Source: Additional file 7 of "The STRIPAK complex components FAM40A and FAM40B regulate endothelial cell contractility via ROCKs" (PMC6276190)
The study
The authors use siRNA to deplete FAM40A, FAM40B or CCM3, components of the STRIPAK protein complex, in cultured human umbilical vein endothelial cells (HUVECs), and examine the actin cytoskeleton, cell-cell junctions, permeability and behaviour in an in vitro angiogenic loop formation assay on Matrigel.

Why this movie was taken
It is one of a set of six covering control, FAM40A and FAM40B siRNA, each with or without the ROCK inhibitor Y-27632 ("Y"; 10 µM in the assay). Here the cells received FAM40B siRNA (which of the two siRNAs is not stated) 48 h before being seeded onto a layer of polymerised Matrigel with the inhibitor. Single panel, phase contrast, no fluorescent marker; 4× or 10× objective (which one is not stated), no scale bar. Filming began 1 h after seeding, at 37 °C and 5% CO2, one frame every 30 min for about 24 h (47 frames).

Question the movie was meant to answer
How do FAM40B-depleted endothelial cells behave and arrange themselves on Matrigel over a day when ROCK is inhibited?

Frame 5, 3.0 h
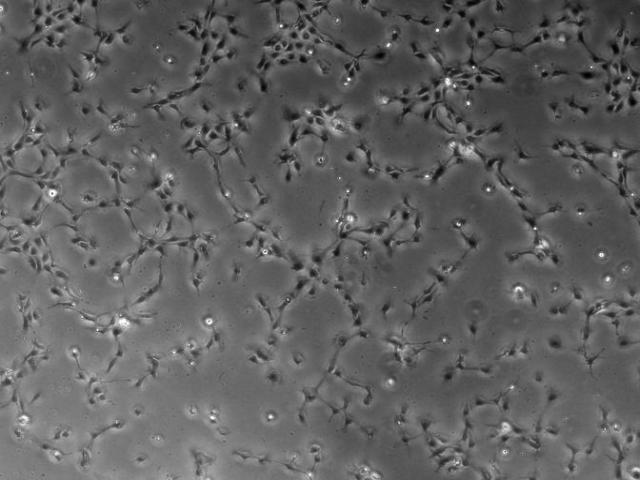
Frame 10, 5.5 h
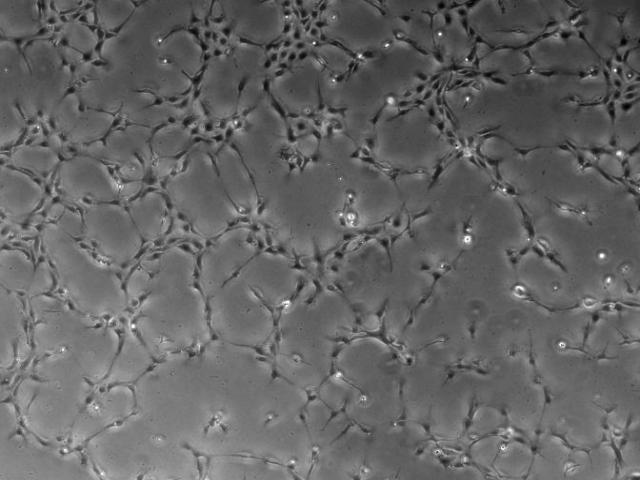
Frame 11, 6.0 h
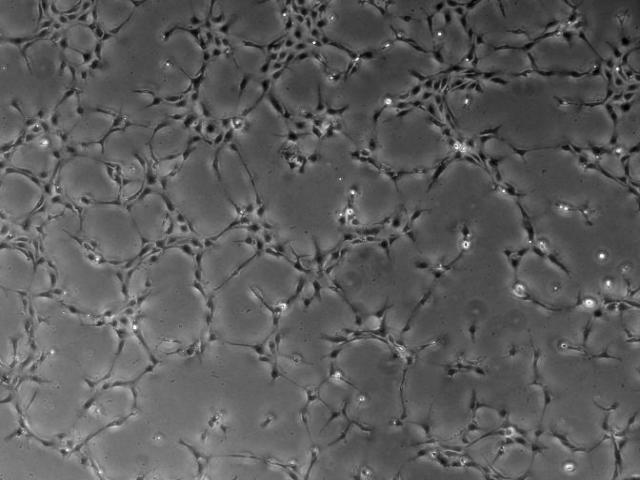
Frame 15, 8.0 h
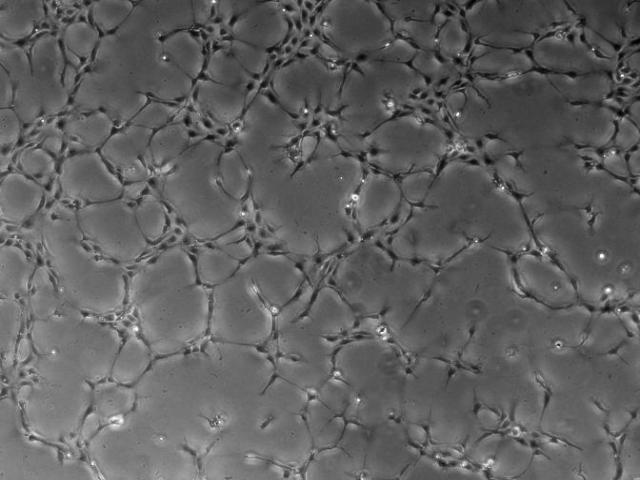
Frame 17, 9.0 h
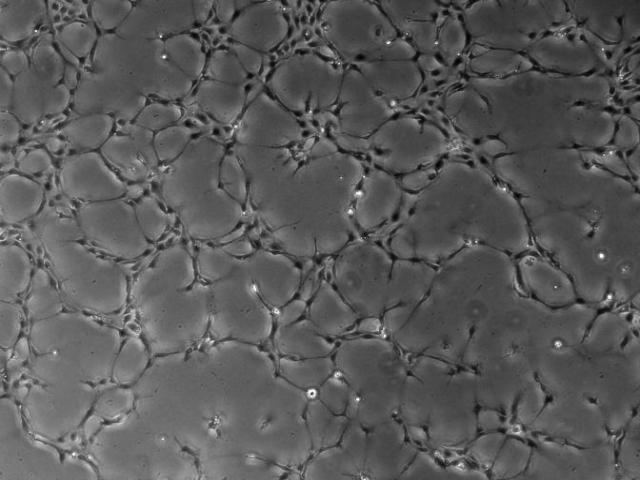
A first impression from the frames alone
One site goes from bridge to failed bridge to rounded cell to the long curved process that later finds a partner. Seen: two parallel strands run from the upper-left cluster to the node below by 3-6 h. The left one loses its lower end by about 7.5-8 h, bends toward its sister and encloses a lens-shaped loop by 8.5 h, then lets go by 11 h. A pale rounded, haloed body sits at this spot at 12 h. By 12.5-13 h a process emerges from the same stretch of cord, lengthens into the curved process by 14 h and gains a partner at 18.5-19 h. The notes describe these pieces separately. Inference: a released cell rounds up, perhaps to divide, is taken back into the cord and becomes a probing cell. That would be a role cycle, not random protrusion.

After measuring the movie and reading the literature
One cell keeps its arm through brief rounding
At one place in a network of blood-vessel cells, a cell at a bend put out a thin arm, rounded up briefly (perhaps to divide) and recovered with an arm on the same line, which joined a neighbouring strand about six hours later; the arm came before the rounding and was not produced by it.

Whether the cell divided, and whether the same cell owns the late bridge, cannot be tested in this unlabelled movie. What follows is 1 site in 1 movie.

The first reader linked four sightings at one place: a bridge that fails, a released cell that rounds up, a new process, and a later connection. Most of the sightings are real. Their order and the causal story are not.

Two parallel strands form by 3.5-4 h. The left thins in mid-length and is continuous again at 7-8 h, when its lower end shifts from the node to the foot of its sister. The two enclose a lens and zip together. A corner cell sits at the bend, held by a trunk above and a link below. The link is weak at 10-10.5 h and lost in the background during rounding, so a short break is possible; it is measurable at 11-11.5 h and strong at 13 h. No free cell is seen.

Timing decides the matter. By eye the leftward process starts at 8.5 h; it exceeds the empty-gel range from 10.0 h and is strong by 11.5 h. Only at 12.0 h does the corner cell become a pale sphere. The process is still beside it, at about half strength and more than twice the null limit, and recovers on the same line. Drift and compression do not explain it. At 18.5-19 h the tip of the curved process joins the lower cord and another cell's prong meets its middle. So the rounding did not make the process.

Division is the likeliest reason for the rounding, by inference. It lasts under an hour with full recovery, and by eye about 7 of 9 bright rounding events in siControl+Y leave two bodies. Here two daughters cannot be separated. Arms do not always survive: about 2 of those 9 keep a clear one and some lose theirs. A second automatic search gave too many false hits for a rate.

The source paper's loop-assay figures and text report loop counts and rescue by the inhibitor; I found nothing on division or single bridges. The behaviour fits known biology: endothelial cells under ROCK inhibition keep pre-mitotic shape, daughters re-spread along retraction fibres, and network strands merge.

What is left is one modest example. Testing it needs nuclear and membrane labels every few minutes, with and without Y-27632, scoring arm survival per division.

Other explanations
1. First reader's role cycle (broken bridge, freed cell, rounding, new probing process): the parts lie at one site, but the process clears background 2 h before rounding and the upper trunk stays. The lower link may have broken briefly. Likelihood 0.04.
2. Non-mitotic rounding or blebbing, then recovery: for, no two daughters here; against, look-alikes in siControl+Y often end as two bodies. Likelihood 0.15, within the 0.75 above.
3. A passing round cell over an unchanged corner cell: for, one frame only; against, the dark corner body itself disappears (51 to 5 dark pixels) and its shape changes afterwards. Likelihood 0.05.
4. Another cell takes over the same line after frame 26, when the body merges with the cord: cannot be excluded. Likelihood 0.25 that the late bridge is not the same cell or its daughter.
5. Codec ghost or splice: checks negative. Likelihood 0.01.

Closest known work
Nearest: PMC7619237 (opened at passages). Endothelial division can keep interphase shape; human endothelial cells in 2D normally round, and Y-27632 reduces rounding so shape persists. Same: endothelial cells, ROCK inhibition, process kept through mitosis. Differs: here the body does round, mitosis is unproven, and the setting is a Matrigel network.
PMC7614879 (opened at passages): daughters re-spread along retraction fibres into the mother's footprint; ROCK inhibition prevents fibre severing in Ras-expressing MCF10A cells and raises fibre number. Differs: epithelial cells, no network.
PMC12074657 (opened at passages): merging of lacunae and branches in endothelial networks. Same: strand merging. Differs: no single-cell history in the passages read.
PMC7521479 (abstract only): fibre memory and spindle axis.
Left as new: one example in which such a process is later part of a bridge in a Matrigel network.

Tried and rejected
First rounding detector: missed the site (33.8 against 38), so its counts (9 to 82 per movie) are not used. Second detector: thresholds set from the site, so finding it is not independent. It gave 4 hits in the main movie, 35 in siControl+Y and 16 in siControl, but by eye many hits in the displayed sample (16 of 35; 16 of 16) are gaps between moving cells, not roundings, especially in siControl; no rate or treatment comparison is drawn. Of the 4 main hits only the site itself has a scoreable free process. Profile script in a check returned no numbers; replaced by a check. Lower link at frame 23 not above null. Daughter count failed.

